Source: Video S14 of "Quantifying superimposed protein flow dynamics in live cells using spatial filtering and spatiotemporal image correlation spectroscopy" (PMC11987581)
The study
The authors use STICS, which correlates intensity fluctuations within small image regions over time to draw flow vectors, and test whether spatial filtering beforehand helps separate flows at different scales.

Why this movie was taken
It tests the analysis region (ROI) size on unfiltered images. A human dendritic cell expresses LifeAct-GFP (grey, labels F-actin); the paper describes podosomes as micron-sized actin-rich structures at the adhesion surface. Confocal microscopy, 0.14 µm pixels, one image per 15 s. Arrows are STICS vectors; longer means faster, and colour apparently also follows speed (no colour key seen). Each vector field uses 5 frames (K, field number; F, frames; T, time), up to 24 min. The opening card reads "Original Image (OI), ROI size 16" (pixels, about 2.2 µm). The frame count suggests about three runs, possibly with other ROI sizes, so the clock may restart. Scale bar 10 µm; arrow key 1 µm/min.

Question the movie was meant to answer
How do the direction, speed and local agreement of the vectors depend on ROI size in unfiltered images?

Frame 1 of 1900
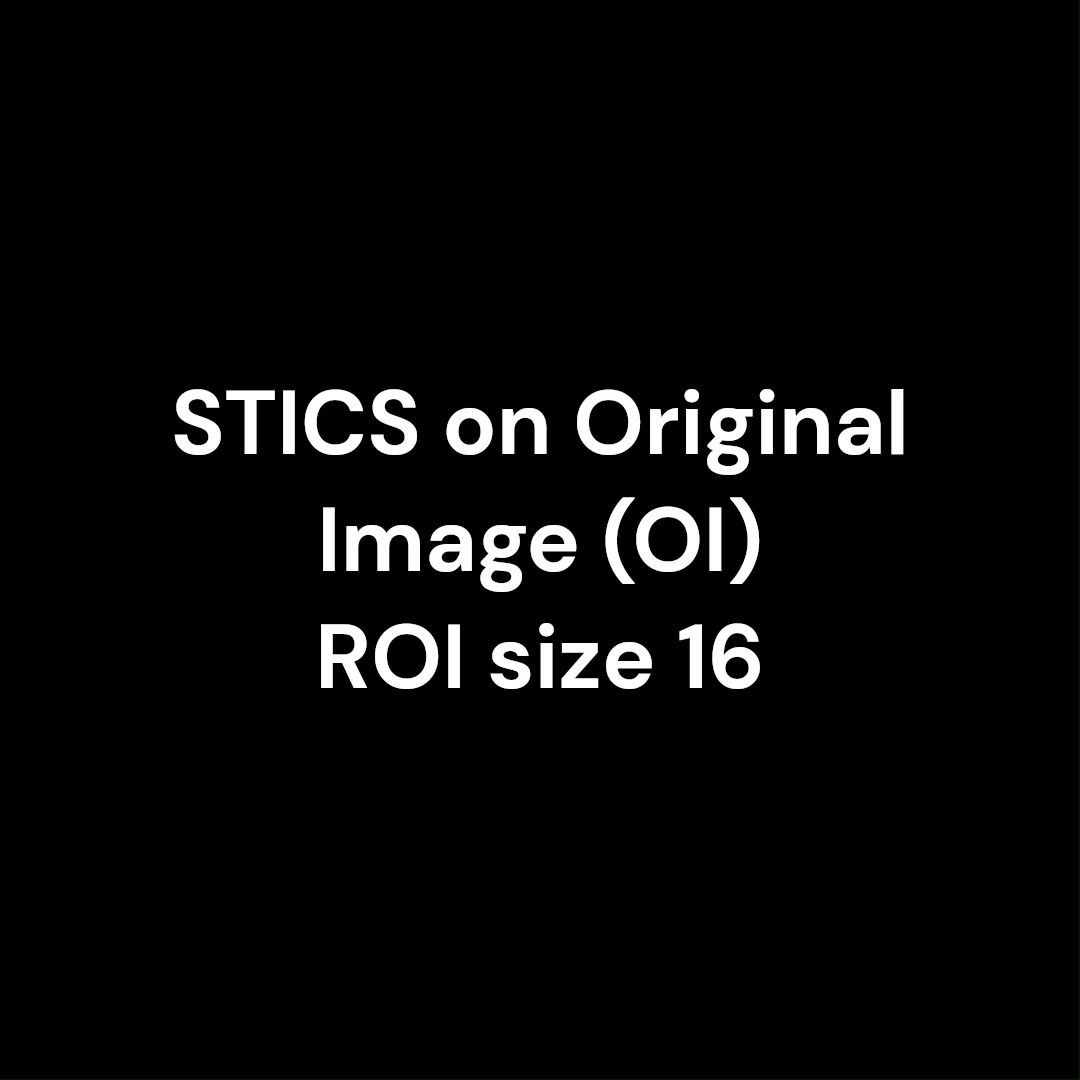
The system is a human dendritic cell gripping its substrate through podosomes, whose F-actin is reported by LifeAct-GFP. From other work, each podosome has a core of Arp2/3-branched actin, roughly half a micron to a micron across, surrounded by a ring of integrins and adaptors such as vinculin and talin. Actomyosin cables link neighbouring cores into clusters. Cores polymerise and turn over within minutes, pushing on the substrate in oscillating cycles, and the cell uses them to probe and degrade matrix as it migrates. Actin can therefore move on at least two scales: within and around single podosomes, and as collective drift of whole clusters.

The experiment asks which of these motions STICS reports. A 16-pixel region, about 2.2 µm, should hold only one or a few podosomes, so its vectors probably follow local motion; larger regions would average over neighbours. Because LifeAct reports filament density, a core that grows on one side and shrinks on the other could register as flow without any filaments being transported.

The cell's state is not yet known: this frame is only the card announcing unfiltered images at ROI size 16, so no podosomes or vectors can be judged.

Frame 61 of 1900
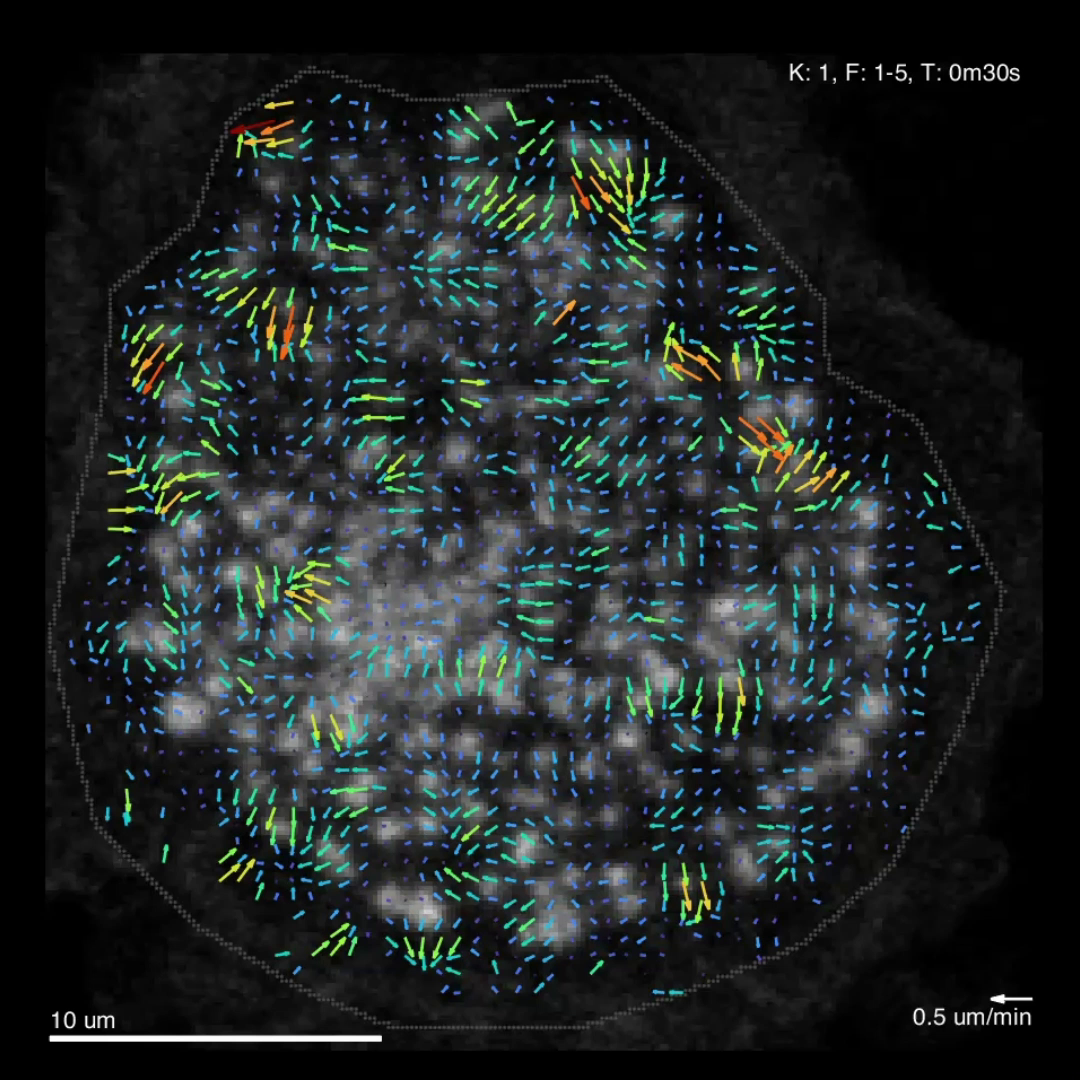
The dendritic cell holds an extensive podosome field, with LifeAct-GFP marking more than two hundred actin puncta, most about 1 µm from their nearest neighbour. The brightest lie mostly toward the lower and lateral borders, and a denser, diffuse actin patch occupies the centre-left, possibly crowded podosomes with the filaments between them. A dim actin-containing lamella reaches beyond the puncta, so the border of the podosome field is not the cell's edge.

Over this first minute the actin shows no common drift. Vectors agree only in patches of a few microns or less, and adjacent patches point different ways, so podosomes seem to be remodelling locally. Most speeds fall well below the 0.5 µm/min key, meaning shifts of only a pixel or two across five images. The fastest patches are mainly in the upper half and along its flanks, where actin is often dim, so they could be mobile or newly forming podosomes, or poorly constrained correlations.

Vectors converge left of the central patch, which might reflect local assembly rather than transport. Vectors sit about 0.6 µm apart, so neighbouring regions overlap and some of their agreement is built in.

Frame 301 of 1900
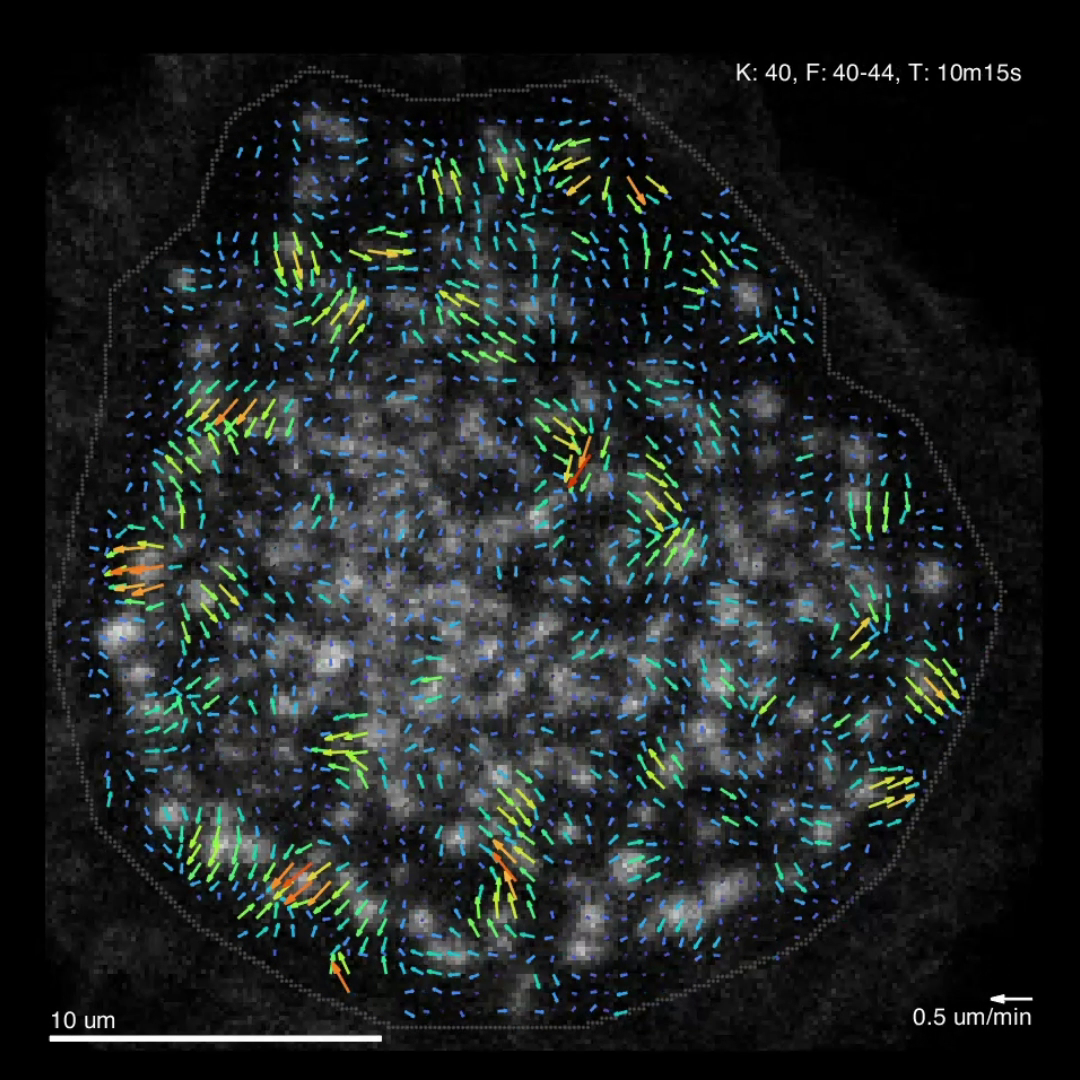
The dendritic cell rebuilds its podosomes and also moves the borders of the field they form. Over nearly ten minutes the number of LifeAct-GFP puncta stays near 230, but their pattern comes to resemble the starting one only weakly. The podosome front advances by 1–2 µm at the right-hand tip and at the base. Meanwhile the upper-right margin, above the right lobe, loses more than half its puncta and opens a gap. The cell therefore shifts adhesion from one margin to others while keeping its total number of podosomes nearly constant. The centre-left patch also fades by about a tenth relative to the rest of the field.

The fast vector patches do not last as steady streams. They switch place and direction between fields, recurring at the upper-left and lower-left margins, so the earlier upper-half bias was not stable. The crowded centre stays mostly slow, perhaps because linked neighbours restrain one another or because opposing motions cancel within a region. At the sparse edges, a single core appearing or fading could dominate the correlation. Some recent images are grainier, so isolated fast vectors there deserve less trust; whole-field brightness hardly falls, which argues against bleaching as the cause.

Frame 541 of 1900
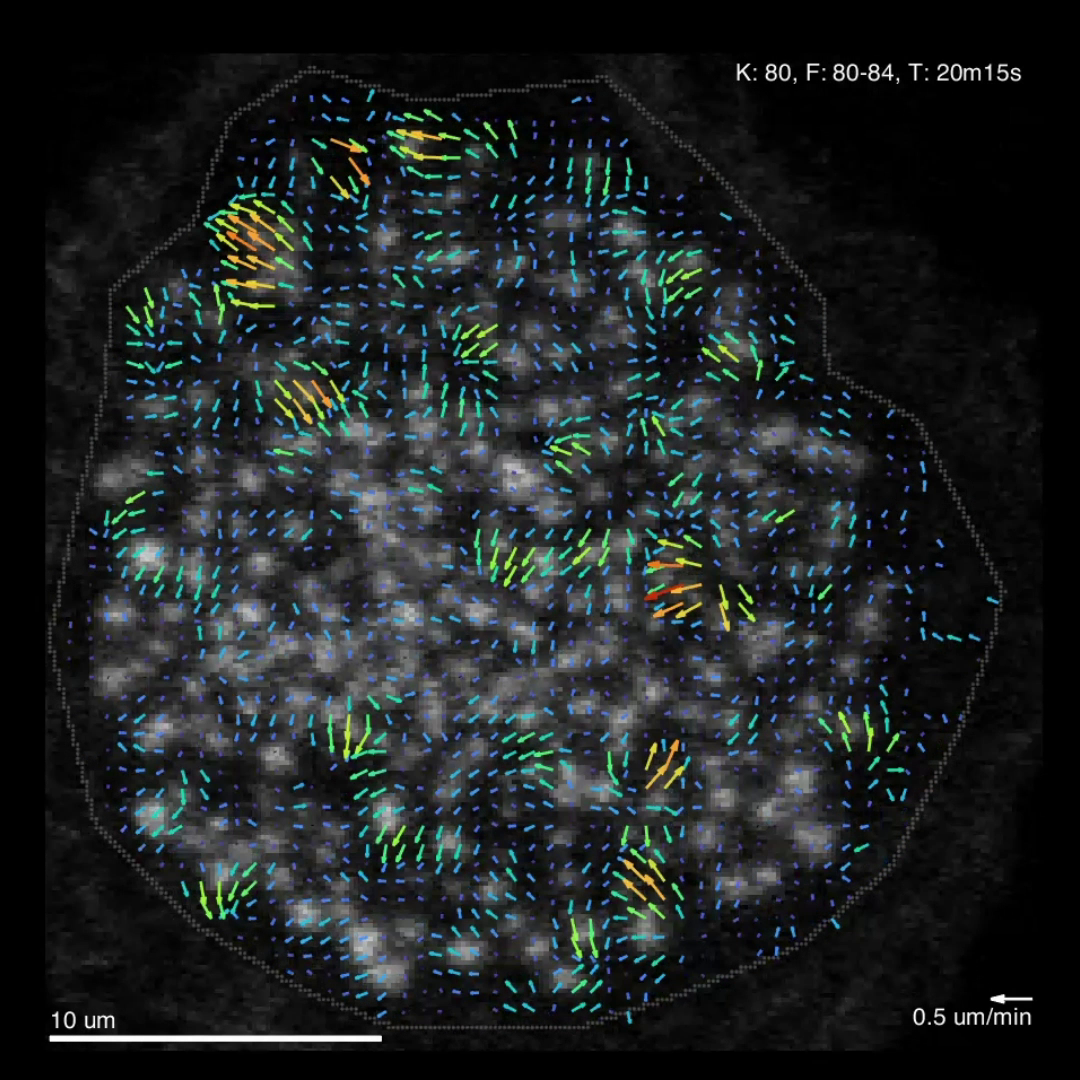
The dendritic cell regains podosomes at one margin and abruptly loses them at another. Between about 10 and 13 min LifeAct-GFP puncta return to the cleared upper-right margin. The right-hand tip holds its advanced position until about 15 min, then its outermost podosomes fade within roughly a minute and a half and the front falls back by about 2 µm. The lower-left margin brightens steadily. Vectors show no matching leftward drift and the whole pattern shifts by only about 0.3 µm, so the change comes from loss and assembly rather than transport.

Fast patches still come and go between fields, and the centre stays mostly slow. Near 12 min, vectors radiated from a spot in the lower centre and then vanished, as a spreading actin structure or a fluctuation might produce. The strong patch at the upper-left border spans about 2.5–3 µm, close to the region size, so one podosome's change, shared by overlapping windows, could explain its coherence.

The image grain comes and goes, so it does not report a lasting change in the cell.

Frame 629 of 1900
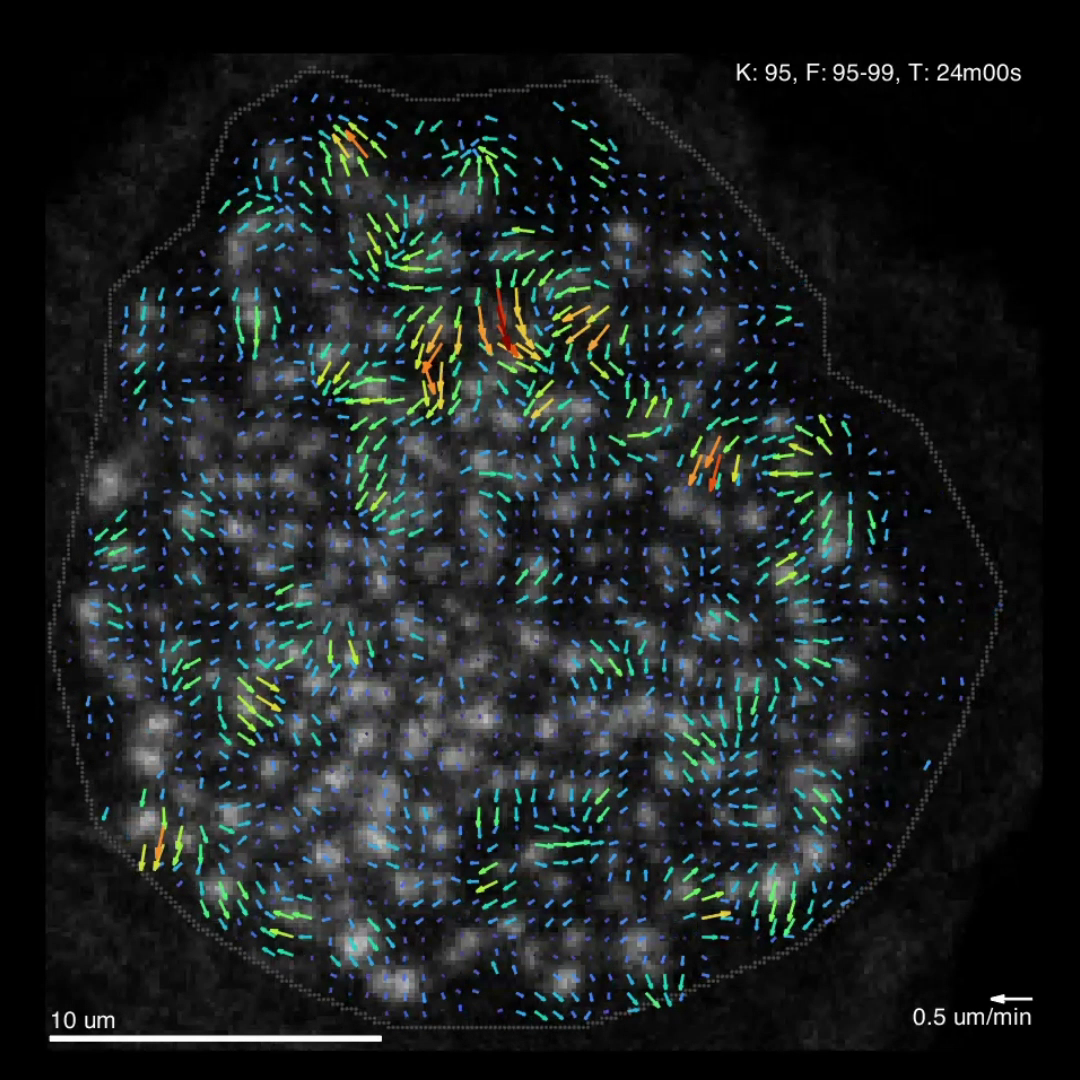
The dendritic cell ends this stretch with actin changes in its sparse upper half that look coordinated over a longer distance. At 24 min, fast vectors in the upper centre point mostly toward the crowded interior across 6–8 µm, several regions wide, so window overlap alone cannot explain their agreement. The podosomes there do shift inward, but at only about 0.14 µm/min, several times slower than the fastest vectors at about 0.8 µm/min. LifeAct-GFP fades by about a fifth in the middle of this region while it strengthens on the interior side, so actin loss and assembly probably make a slow inward shift look fast. Some actin also strengthens toward the border, where a few vectors point outward. The pattern was not established at 20 min, and elsewhere fast patches remain scattered and short-lived.

The right-hand tip stays depleted and the left flank lined with puncta, so that asymmetry has lasted. The centre stays mostly slow. Its actin brightness rises by about a fifth between 22 and 23 min and then falls back, while total field brightness stays nearly level. This is a local change over minutes, as expected if neighbouring podosomes grow and shrink together.

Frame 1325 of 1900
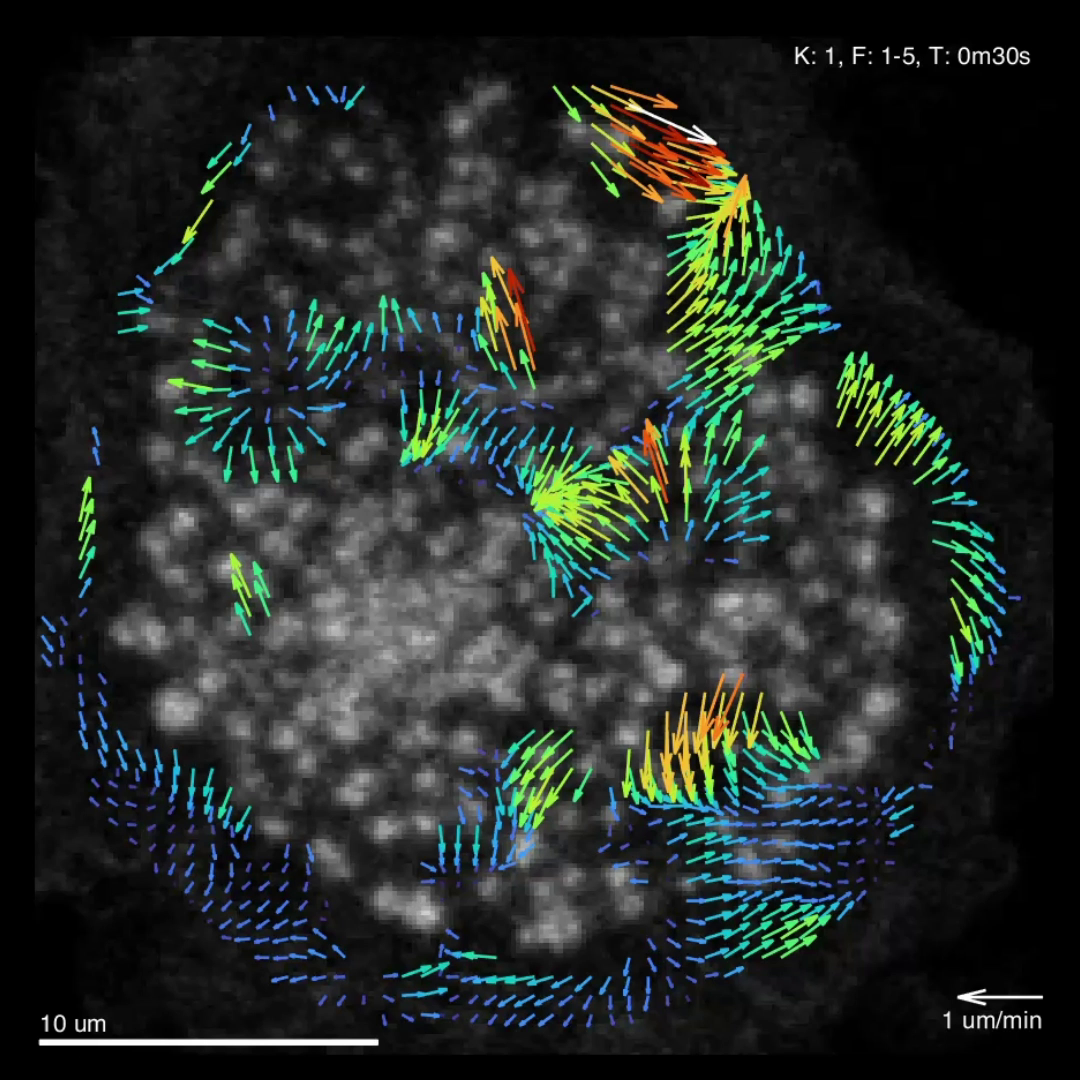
The dendritic cell has not jumped to a new state: the same 24 min are being analysed again. A run with 32-pixel regions, about 4.5 µm, has passed, and a card now announces 64 pixels, about 9 µm. The clock is back at 30 s, and LifeAct-GFP again shows the diffuse centre-left patch and bright puncta along the lower and lateral borders.

At 32 pixels, vectors still covered nearly the whole field, mostly below 0.5 µm/min, but agreement between neighbours faded over about 4 µm instead of 2 µm. Patches merged into broader bands that were still brief. At 64 pixels, vectors agree over roughly 4–9 µm, and some reach about 1 µm/min. Because the podosomes behaved identically in every analysis, this agreement and speed partly reflect the method. About half the crowded interior now has no vectors, perhaps because many cores growing and fading independently share no single displacement. The smaller regions almost never left gaps, however, so a stricter rejection of poor fits could also be responsible.

Surviving vectors cluster along the sparse margins and in interior patches. Those converging at the upper-right lie at the border of the podosome field, inside the dim lamella, and need not report protrusion of the cell's edge.

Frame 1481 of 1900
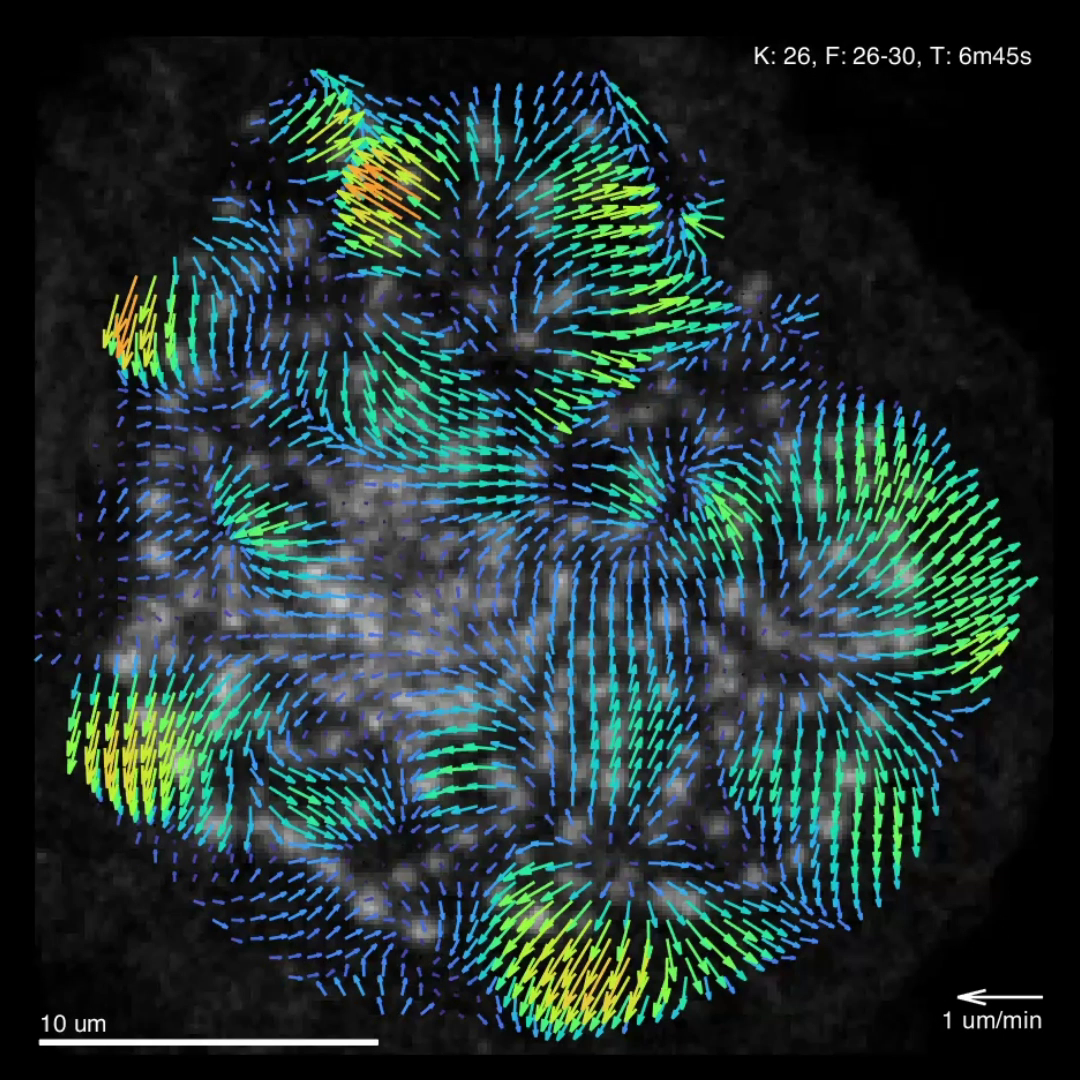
The dendritic cell still shows no common drift, but by 6 min 45 s its actin signal yields vectors almost everywhere, including the crowded interior. For most of the preceding six minutes vectors held to the margins and shifting patches, with a broader spell near 4 min 30 s, and coverage jumped within a single 15 s step, so this was not a gradual build-up.

The field forms smooth domains roughly 5–10 µm across, several radiating outward at the right, lower and lower-left borders, mostly below about 0.8 µm/min. The podosomes do not follow them: those near the margins shift outward by only about 0.02 µm/min on average. LifeAct-GFP brightness and sharpness also stay level, so a focus or intensity change shared across the cell is unlikely. In dendritic cells, actin flows can be coordinated over 6–8 µm (PMC5062568). Changes in podosome brightness spread over several neighbours could produce such domains without moving the cores, though the abrupt onset suggests that the fit itself is close to a threshold.

Crowding alone therefore cannot explain the earlier gaps; how the actin signal changes during those five images also matters. Meanwhile the upper-right margin is losing podosomes, a slower change that these domains do not report.

